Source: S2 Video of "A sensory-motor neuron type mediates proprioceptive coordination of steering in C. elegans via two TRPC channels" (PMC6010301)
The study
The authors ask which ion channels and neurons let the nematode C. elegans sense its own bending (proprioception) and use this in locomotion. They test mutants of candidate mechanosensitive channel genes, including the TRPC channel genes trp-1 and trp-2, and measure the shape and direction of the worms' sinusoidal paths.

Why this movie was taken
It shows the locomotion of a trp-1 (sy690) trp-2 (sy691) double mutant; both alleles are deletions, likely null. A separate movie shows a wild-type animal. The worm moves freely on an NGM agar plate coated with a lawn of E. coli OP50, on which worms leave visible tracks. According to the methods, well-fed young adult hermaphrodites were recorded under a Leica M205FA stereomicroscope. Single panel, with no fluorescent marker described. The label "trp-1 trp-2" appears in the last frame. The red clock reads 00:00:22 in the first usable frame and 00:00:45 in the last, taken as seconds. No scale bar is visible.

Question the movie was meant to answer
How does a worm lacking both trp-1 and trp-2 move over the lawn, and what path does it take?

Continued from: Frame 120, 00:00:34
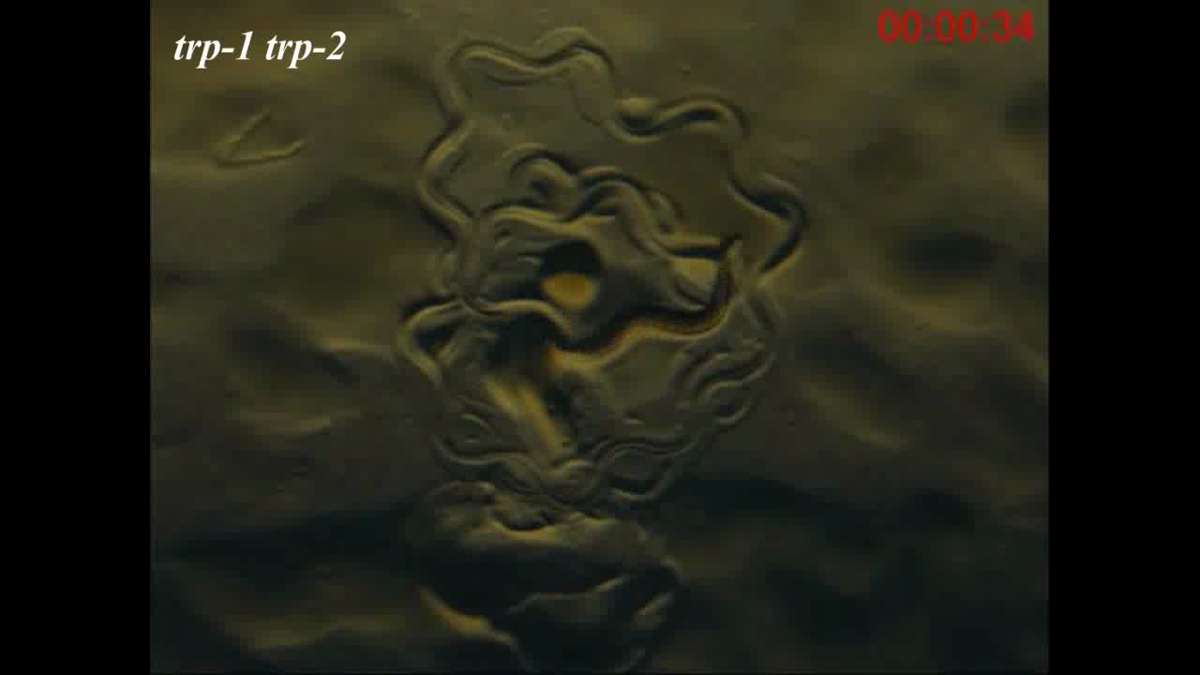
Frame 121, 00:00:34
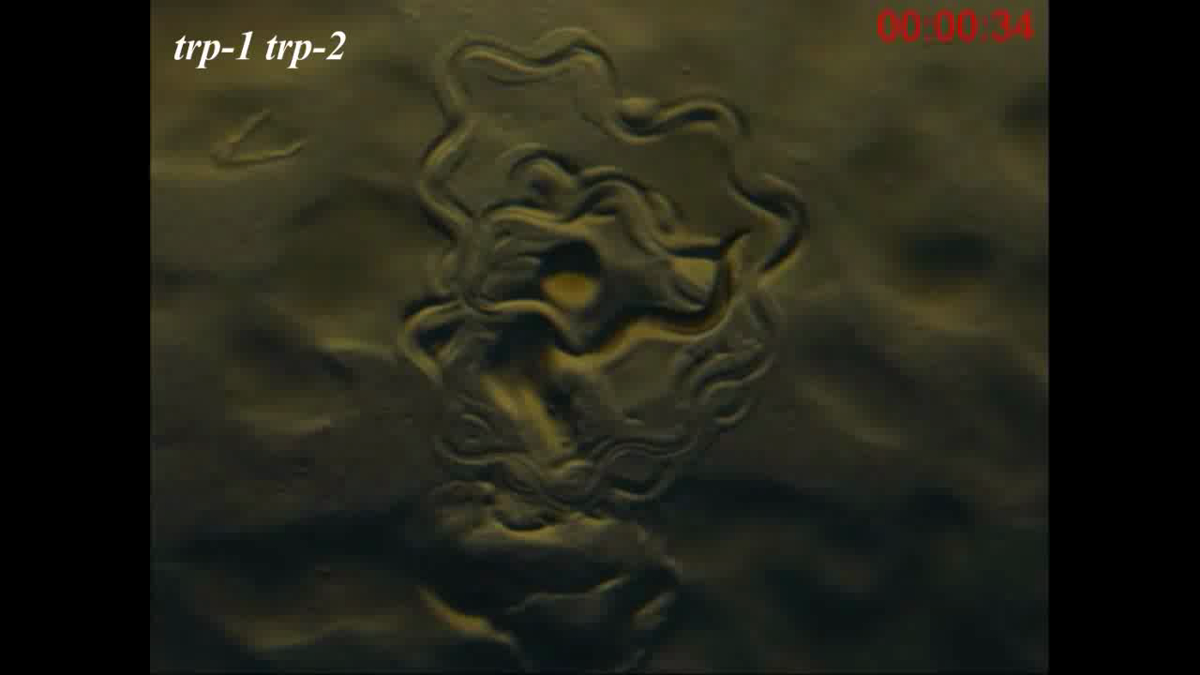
The mutant is switching its head from the latest inner turn to the opposite, outward bend. In under a second the tip moves forward by only a small fraction of the body length and tilts modestly outward, toward the groove laid at the start of this loop. The bends behind it hold their places on the agar, so the roughly right-angle inner turn is still in the neck and body.

Head muscles on the outer side are probably starting to contract as the inner side relaxes, so the head rhythm again ends an inner bend without TRP-1 and TRP-2. That fits the earlier reading that their loss changes the depth or duration of bends rather than abolishing alternation.

The outward bend is so far much shallower than the turn before it, but it has only just begun, so it does not yet count as another under-correction. The tip also lies among older grooves, which could be deflecting it.

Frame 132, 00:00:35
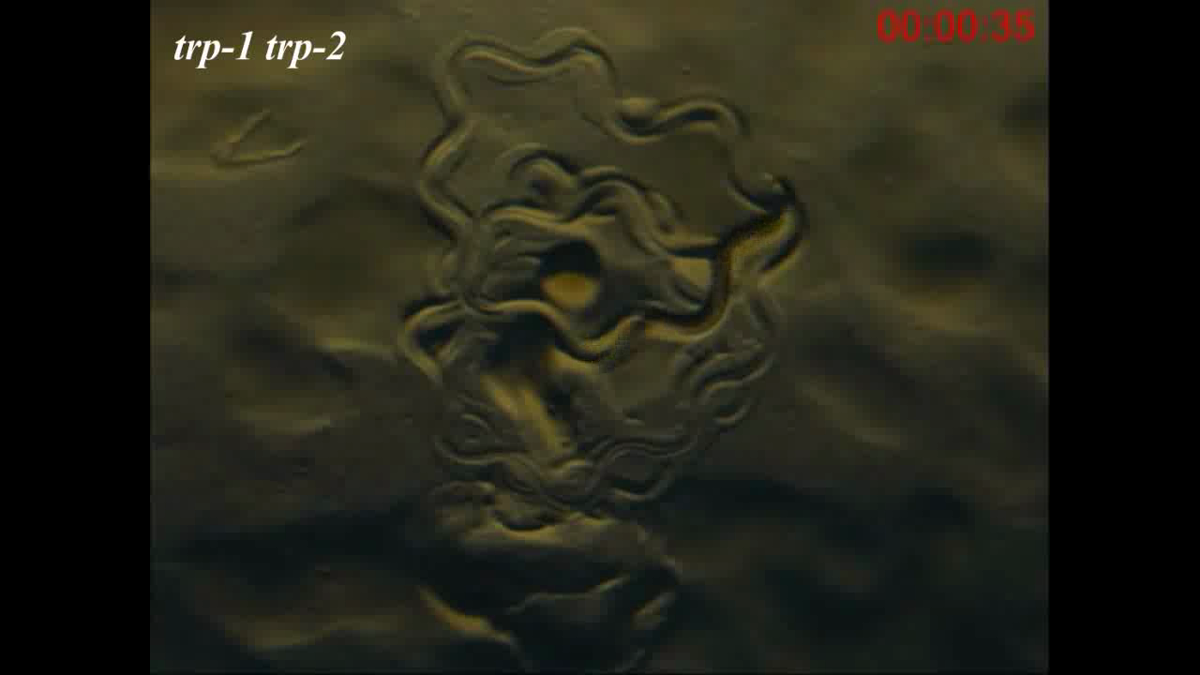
The mutant completes its outward head bend and then starts another inner turn, just as its head reaches the groove laid at the start of this loop. The head first extends outward along a nearly straight diagonal, becomes hard to see against the groove's edge, and then its tip curls back toward the inner side. The earlier inner turn stays nearly fixed on the agar as the body slides through it and the tail is drawn forward without a pause, so propagation and thrust remain intact and the groove does not stop the animal.

The outward bend deepened after 00:00:34 to about 60 degrees, some three-quarters of the preceding inner turn. It is therefore less shallow than it first looked, but still incomplete as a correction. Inner-side head muscles are probably now contracting again, as expected if weakened curvature feedback leaves the two sides unequal without TRP-1 and TRP-2.

This latest curl is weaker evidence than the turns on untracked lawn, because the groove bends the same way here and may be deflecting the head. Circling back has brought the animal onto its own path.

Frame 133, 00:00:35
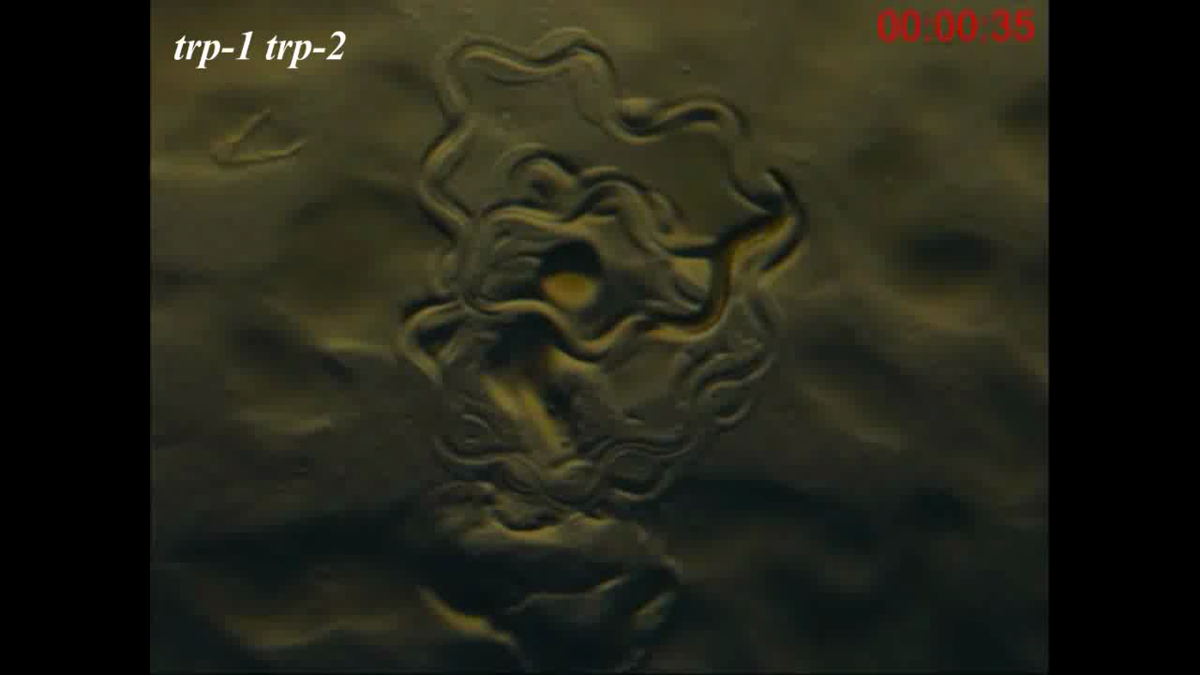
The mutant is deepening the inner head turn that began at the groove and is passing it back into the neck. In under a second the tip advances by a small fraction of the body length back toward the inside of the loop, and the head now lies at roughly a right angle to the segment behind it. The outward bend and the earlier inner turn stay almost fixed on the agar while the body slides through them and the tail is drawn forward, so propagation remains intact.

Inner-side head muscles are probably still contracting. The curl therefore looks like a full head bend instead of a brief deflection, and again exceeds the outward bend before it, as expected if curvature feedback is unbalanced without TRP-1 and TRP-2. It is still the same bend as in the previous note, though, and the groove's curved edge partly hides the head and may be steering it, so it remains weaker evidence than the turns on untracked lawn.

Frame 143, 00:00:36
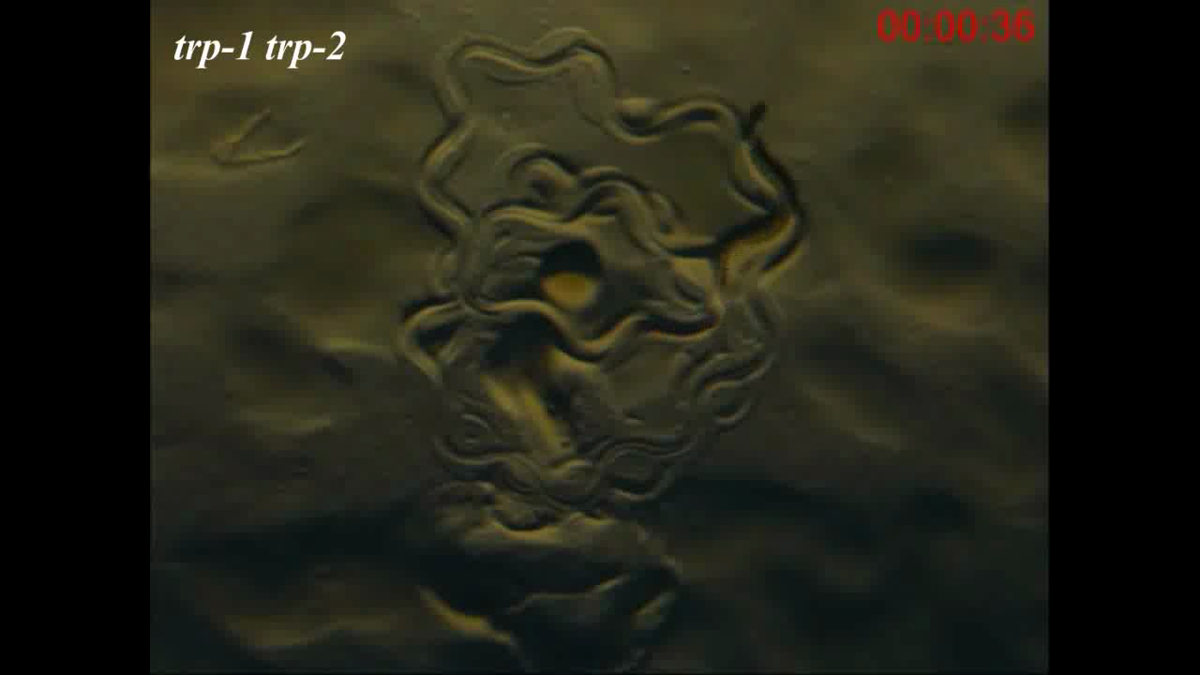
The mutant ends its inner head turn and begins an outward bend, while the rest of the body keeps gliding forward. In about a second the tip advances by roughly a third of a body length. Beyond the crossing where it turned, the head runs just outside the groove laid at the start of this loop, about a body width from it, until the two meet again. The neck and body follow through the inner bend, which holds its place on the agar as the tail is drawn out of the earlier inner turn. Propagation therefore still works without TRP-1 and TRP-2.

The head took a route of its own beside the groove, so the old path did not capture it, although a nearby edge could still have influenced it. Where the two meet, the tip swings outward just as the groove curves back inward. Outer-side head muscles are probably starting to contract, driven by the head circuit's surviving rhythm. Only the tip has turned so far, so this may be a brief exploratory nose movement, and its size cannot yet be compared with the inner bend before it.

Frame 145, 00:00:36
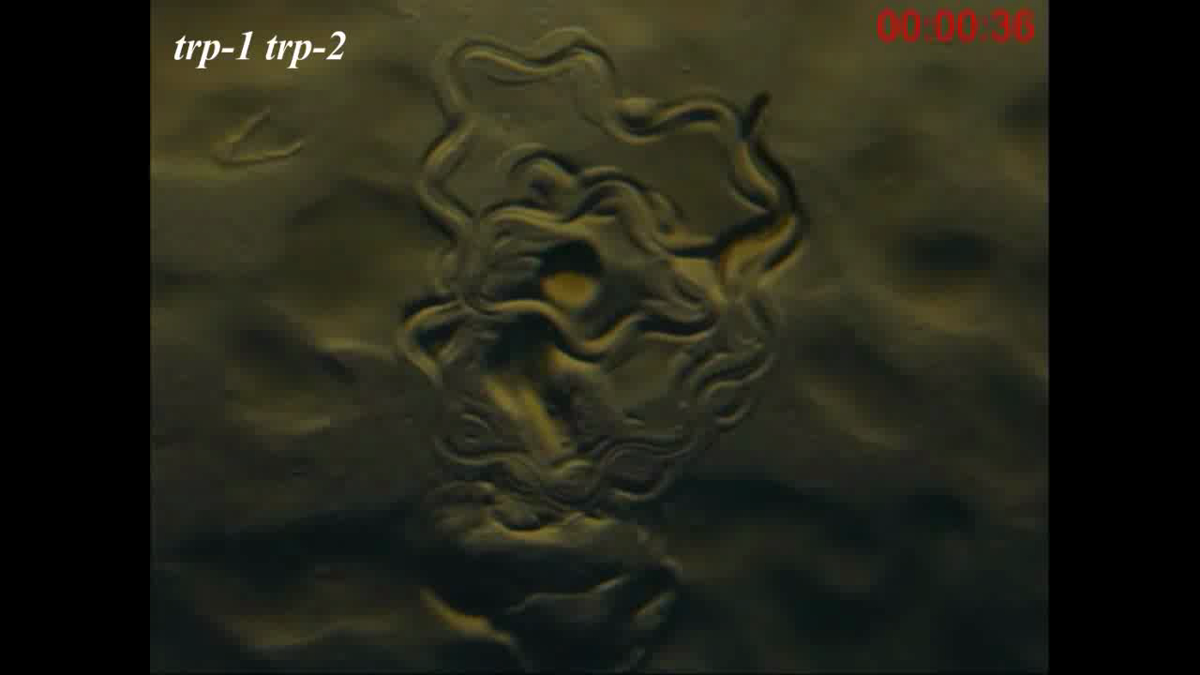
The mutant sustains its outward head bend and carries its head away from the old groove, over untracked lawn. In about a fifth of a second the tip advances by only a small fraction of the body length, while the new bend stays where the path touched the groove's edge and more of the head now lies beyond it. The bend is therefore starting to pass back from the head, and the brief nose movement suggested in the previous note is less likely.

Outer-side head muscles are probably still contracting, so both sides remain usable without TRP-1 and TRP-2. The head now points perhaps 75 to 85 degrees outward from the neck, about two-thirds or more of the preceding inner turn. This correction is larger than several earlier ones, so the imbalance appears to vary from cycle to cycle. Turning away where the groove curves inward also shows that the track does not dictate the head's course, though the bend is unfinished and its final size is still open.

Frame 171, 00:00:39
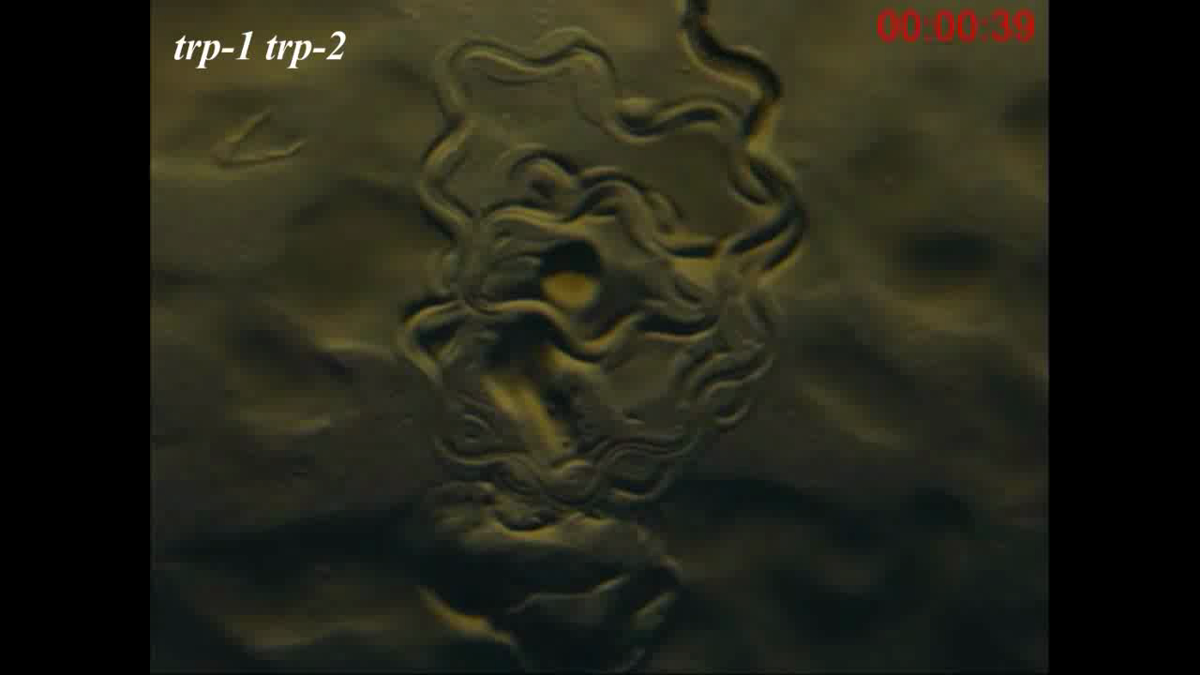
The mutant turns its head inward again, this time on untracked lawn, and then starts another outward bend as it drives away from the ring. It advances most of a body length in under three seconds. The outward bend that carried it away from the groove stopped at roughly 75 degrees. The head then swung inward through about 110 degrees before turning outward by at least 50 degrees and leaving the field. The body follows these bends and its tail has passed the crossing with the old groove, so propagation remains intact.

Because no visible track led this inner turn, groove deflection cannot easily explain it. The two sides still bend unequally, as expected if curvature feedback is unbalanced without TRP-1 and TRP-2, with the outer-side head muscles probably contracting less strongly or for less time than the inner side. The bias is modest, however, and the path now lies outside the earlier loop, so the animal does not follow a fixed circle. With the head hidden, the size of the latest outward bend and the next turn remain unknown.

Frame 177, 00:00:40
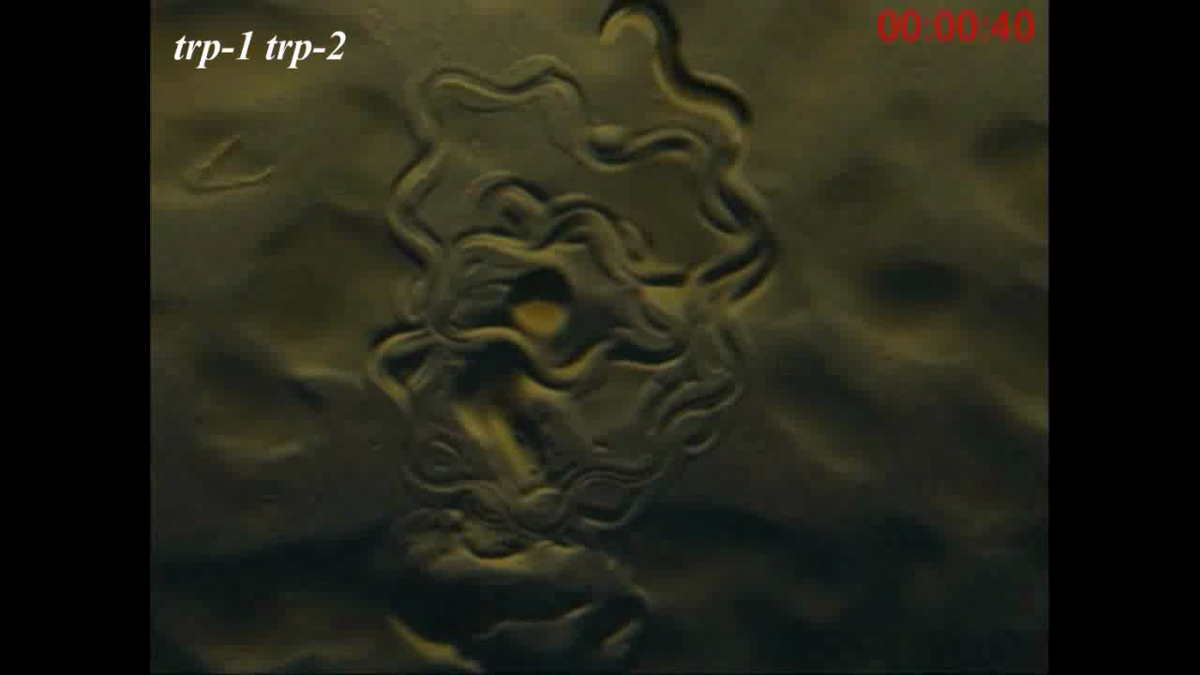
The mutant answers its outward bend with a deeper inner one, so its head now hooks back toward the ring instead of continuing away from it. As the camera shift brings the head into view, the outward bend proves to have stopped at roughly 75 degrees. Beyond it the head arches through well over a right angle, and its tip points back and toward the inner side. The bends behind keep their places on the agar as the body slides forward, so propagation remains intact.

No groove is visible under this head bend, making it another inner turn that a track does not easily explain, and the move outside the earlier loop looks temporary. A hook of about 120 degrees is only slightly deeper than the bends of about 105 that the companion wild-type animal makes to each side, so the path turns as much because the outward bend was shallow as because this one is deep. Unbalanced curvature feedback without TRP-1 and TRP-2 could do this. A spontaneous steep steering turn could look the same, since the bend is still in the head. The next outward swing will show how much of it is corrected.

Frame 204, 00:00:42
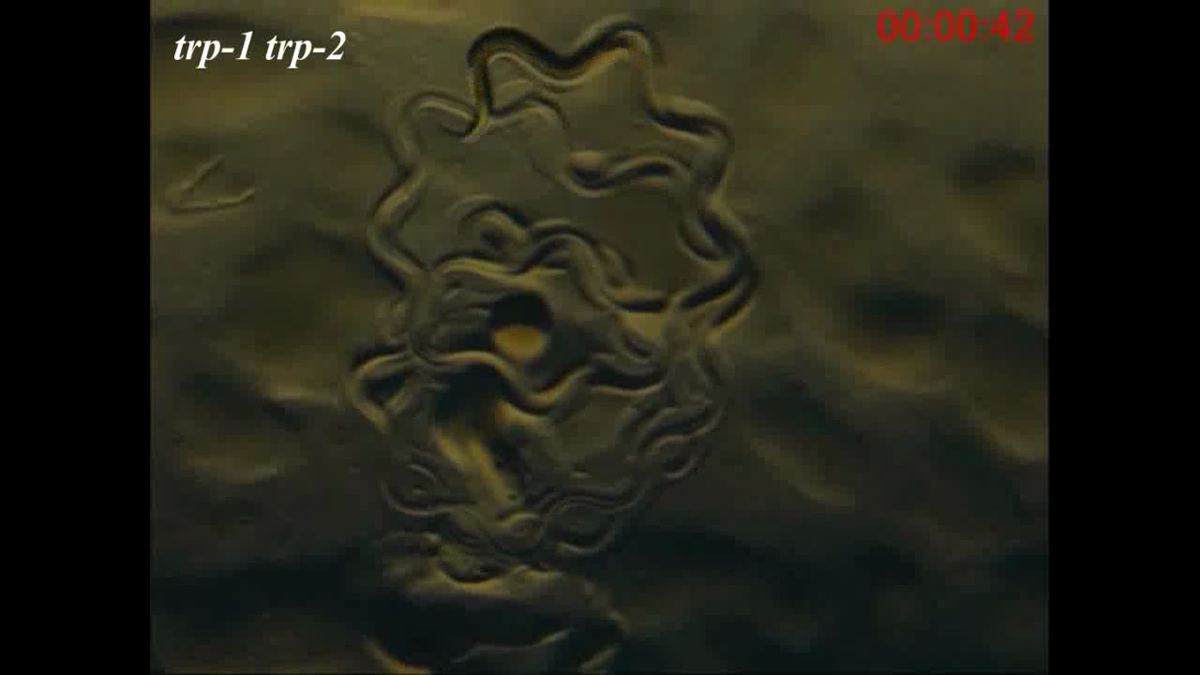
The mutant repeats its unequal alternation on untracked lawn, and its path curves back toward the earlier loop. As the deep inner hook passed into the neck, the head swung outward by roughly 70 degrees, about as much as its last two corrections but well short of the hook of about 120 before it. It then curled inward again by about 130 degrees and headed back to the old loop. The animal advanced most of a body length in under three seconds, and the body followed through the same bends, so propagation remains intact.

Two consecutive inner turns, each only partly undone, make a single spontaneous steering turn less likely. The two sides probably receive unequal drive in each cycle, as expected if curvature feedback is unbalanced without TRP-1 and TRP-2. Here the inner bends run somewhat deeper, and the outward ones clearly shallower, than the roughly 105 degrees each way of the companion wild-type animal. The outer side can still bend well past 45 degrees, so the defect looks like imbalance instead of one-sided failure. The tip now tilts slightly outward at an older groove, which may be deflecting it.

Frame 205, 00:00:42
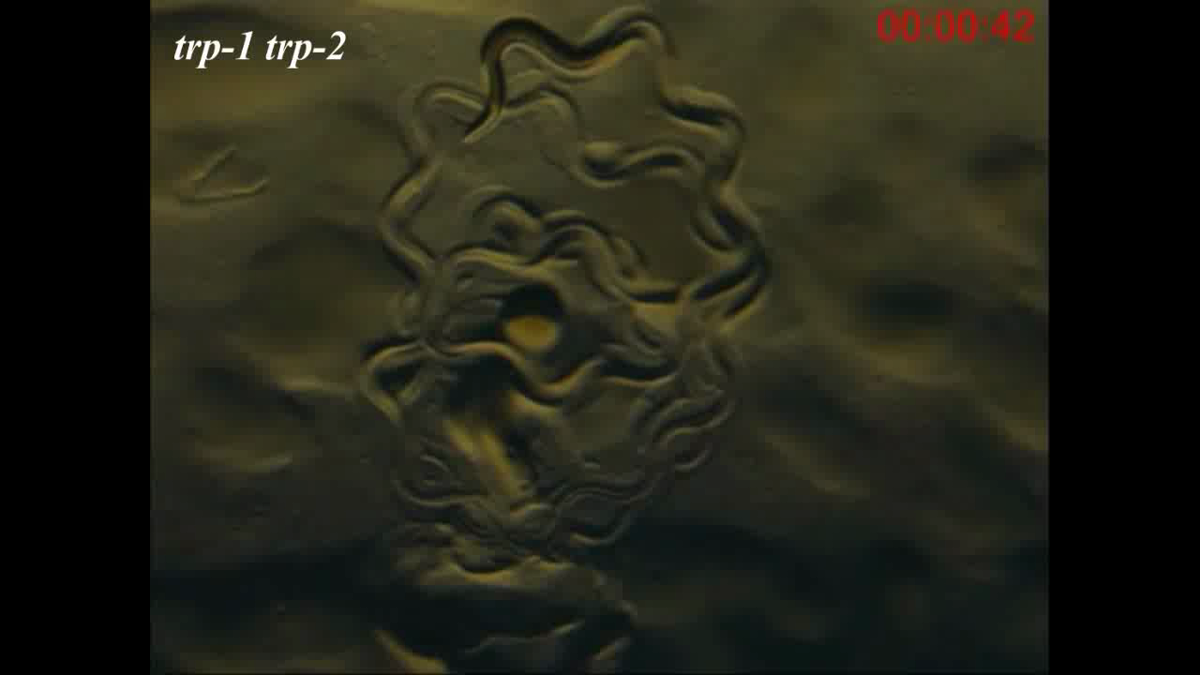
The mutant continues the outward head bend it had just begun. In under a second the tip advances by only a small fraction of the body length and tilts farther outward, to perhaps 50 degrees from the neck. The deep inner hook and the bends behind it hold their places on the agar once the camera shift is discounted, so the body is still gliding through them and propagation remains intact.

Outer-side head muscles are probably still contracting as the inner side relaxes, so the head rhythm again reverses a deep bend without TRP-1 and TRP-2. The tip now extends across the older groove into the earlier loop instead of turning along it, which makes the groove deflection suggested in the previous note less likely. The bend is so far much smaller than the hook of well over a right angle before it, but it is unfinished and does not yet count as another under-correction.

